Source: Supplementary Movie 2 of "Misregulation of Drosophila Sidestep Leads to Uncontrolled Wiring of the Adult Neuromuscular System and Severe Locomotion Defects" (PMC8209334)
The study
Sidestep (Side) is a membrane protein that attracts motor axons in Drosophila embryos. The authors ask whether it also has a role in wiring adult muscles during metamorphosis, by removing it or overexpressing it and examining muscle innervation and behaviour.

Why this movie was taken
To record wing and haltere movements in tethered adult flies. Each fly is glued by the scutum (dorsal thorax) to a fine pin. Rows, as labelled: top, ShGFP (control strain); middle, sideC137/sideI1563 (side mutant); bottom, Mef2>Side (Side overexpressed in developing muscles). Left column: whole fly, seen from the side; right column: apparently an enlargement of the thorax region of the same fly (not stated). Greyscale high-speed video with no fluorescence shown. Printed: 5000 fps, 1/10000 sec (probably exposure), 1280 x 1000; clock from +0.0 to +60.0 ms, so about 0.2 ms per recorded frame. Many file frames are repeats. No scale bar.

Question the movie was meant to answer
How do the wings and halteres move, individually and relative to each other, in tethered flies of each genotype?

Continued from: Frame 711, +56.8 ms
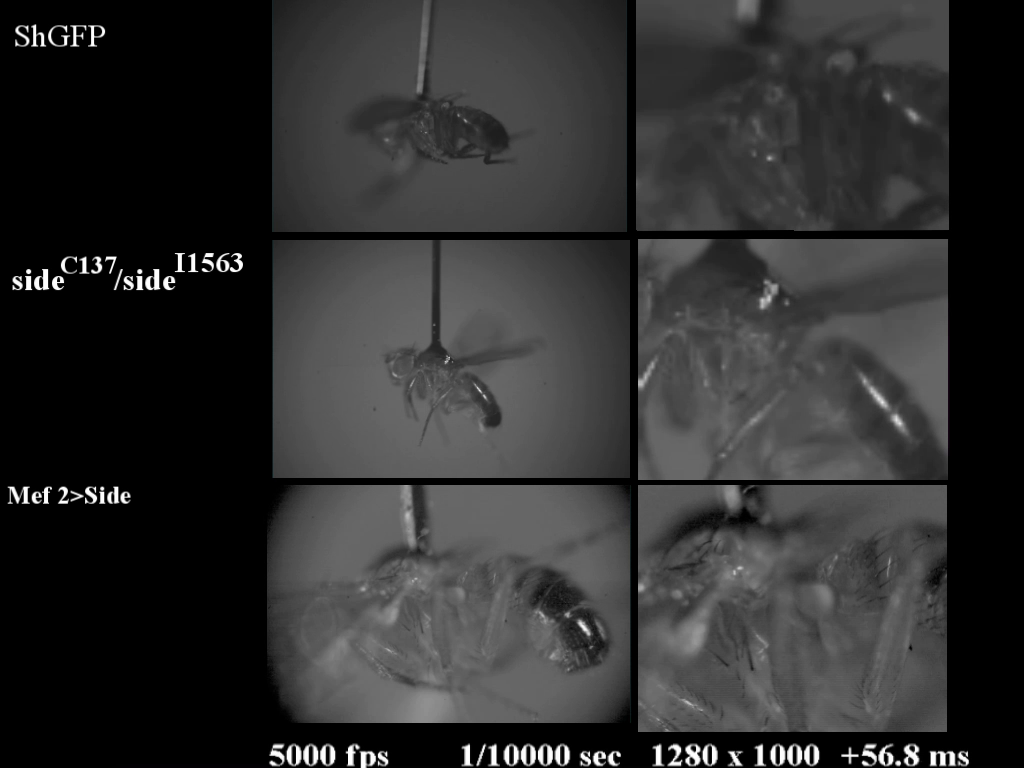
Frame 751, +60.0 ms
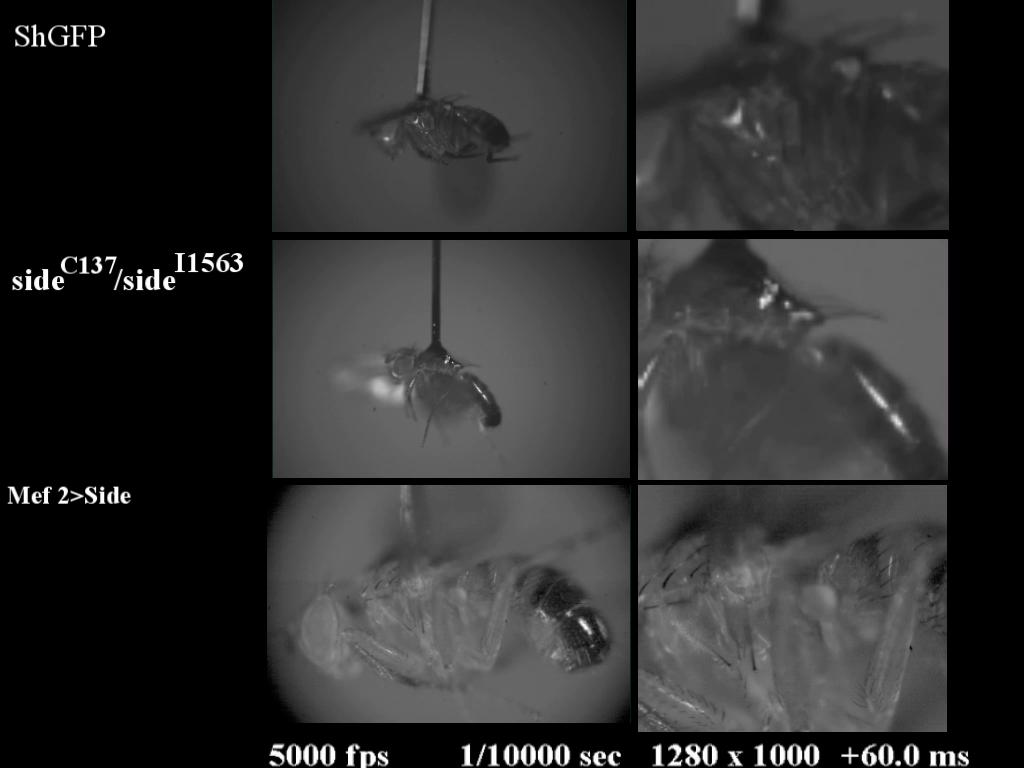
All three flight motors are still running when the recording ends, and the side mutant now shows half a stroke clearly enough to check its coupling. Its wings flash and pause swept back near 57.2 ms (dorsal reversal), cross the abdomen, and are ahead of the head by 60.0 ms. That half-stroke lasts about 2.8 ms, which fits the roughly 7 ms cycle. Meanwhile the pale knob, probably the haltere, rises slightly and reappears between scutellum and abdomen as the wings go forward, so it still moves against them, but by less than its own width. The backward rather than upright reversal probably reflects the steeper body pitch and a tilted stroke plane.

The control rises, holds dorsal reversal from about 58.4 to 58.8 ms, then drops quickly; its knob falls to its lowest point during that pause and is high again by 60.0 ms, a full antiphase swing. In Mef2>Side, the wing goes from ventral reversal through dorsal reversal into downstroke while the presumed haltere stays at mid-height. In this fly power and wing rhythm survive Side overexpression and haltere drive apparently does not, though misrouted innervation remains an inference.

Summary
The fly's flight motor runs on opposing asynchronous muscles. In other work, motor neurons supply calcium while stretch times each contraction, each haltere has its own muscle, and a weak thoracic linkage synchronises it with the wing (PMC8629423). All three flies beat from 0 to 60 ms.

The control repeats about every 4.4 ms (225 per second). Its probable haltere swings about four knob widths, lowest at dorsal reversal (0.6–0.8, 58.4 ms) and high at ventral reversal (3.2, 42.8 ms): close antiphase in every stroke.

The side mutant repeats about every 7.1 ms (141 per second). Its presumed haltere keeps that rhythm but travels less than one knob width in this view and turns about 1 ms before the wings would require for exact antiphase, about a sixth of a cycle.

The Mef2>Side wing repeats about every 4.3 ms (232 per second). Its presumed haltere stays at mid-height throughout, moving no more than the abdomen beside it, so wing power and haltere drive are separated in this fly, possibly through faulty innervation, muscle or linkage.

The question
The movie answers partly. In the control, the two wings beat together and the haltere moves opposite to them (2.0, 3.2, 4.2, 58.4–60.0 ms). The side mutant's wings also move together, with a large but slower stroke; its haltere moves roughly against them, with a short path and an early turn (3.2, 4.2, 60.0 ms), although wing cover hides parts of the cycle and body pitch may distort the view. In Mef2>Side, the near wing passes through both reversals at a near-control rate, and a blade below the abdomen at each mid-downstroke (4.2, 42.8 ms) suggests that the far wing beats in step. The presumed haltere does not visibly beat, so no wing–haltere phase exists to measure. This cannot be assumed for the genotypes: the study's take-off movie shows another side mutant and another Mef2>Side fly raising their halteres above the thorax, and its caption calls haltere movements quite normal. With one tethered fly per genotype and no labelled axons, cause and generality remain open.

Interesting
1. The side mutant beats about 37% slower than the control. Weaker power-muscle activation, altered thoracic stiffness, age or tethering could explain this. Its alleles were induced in the ShGFP strain used as control (PMC9743010), which makes a general background difference less likely, though linked mutations remain. The slow rate is clear; its dependence on Side is uncertain. Test more flies, with neuronal and muscle rescue, power-muscle recordings and calcium imaging.

2. Both experimental flies show less haltere motion than the control: short and early in side, absent in Mef2>Side. The linkage may set haltere timing while the haltere's own muscle supplies most of the swing, so weak innervation could shrink the stroke and shift its phase. Mef2-driven Side does draw embryonic motor axons to muscle prematurely (PMC9743010). The difference is fairly sure for these flies; the mechanism is a guess. Image haltere muscle and its axons, restrict Side to that muscle, and move the wing passively to test linkage.

3. The side mutant's legs hang while the control's stay tucked. This could reflect leg motor miswiring or just posture on the pin; the take-off movie's caption also notes aberrant leg postures. Confidence is low. Film from front and above, and score leg posture at flight onset.

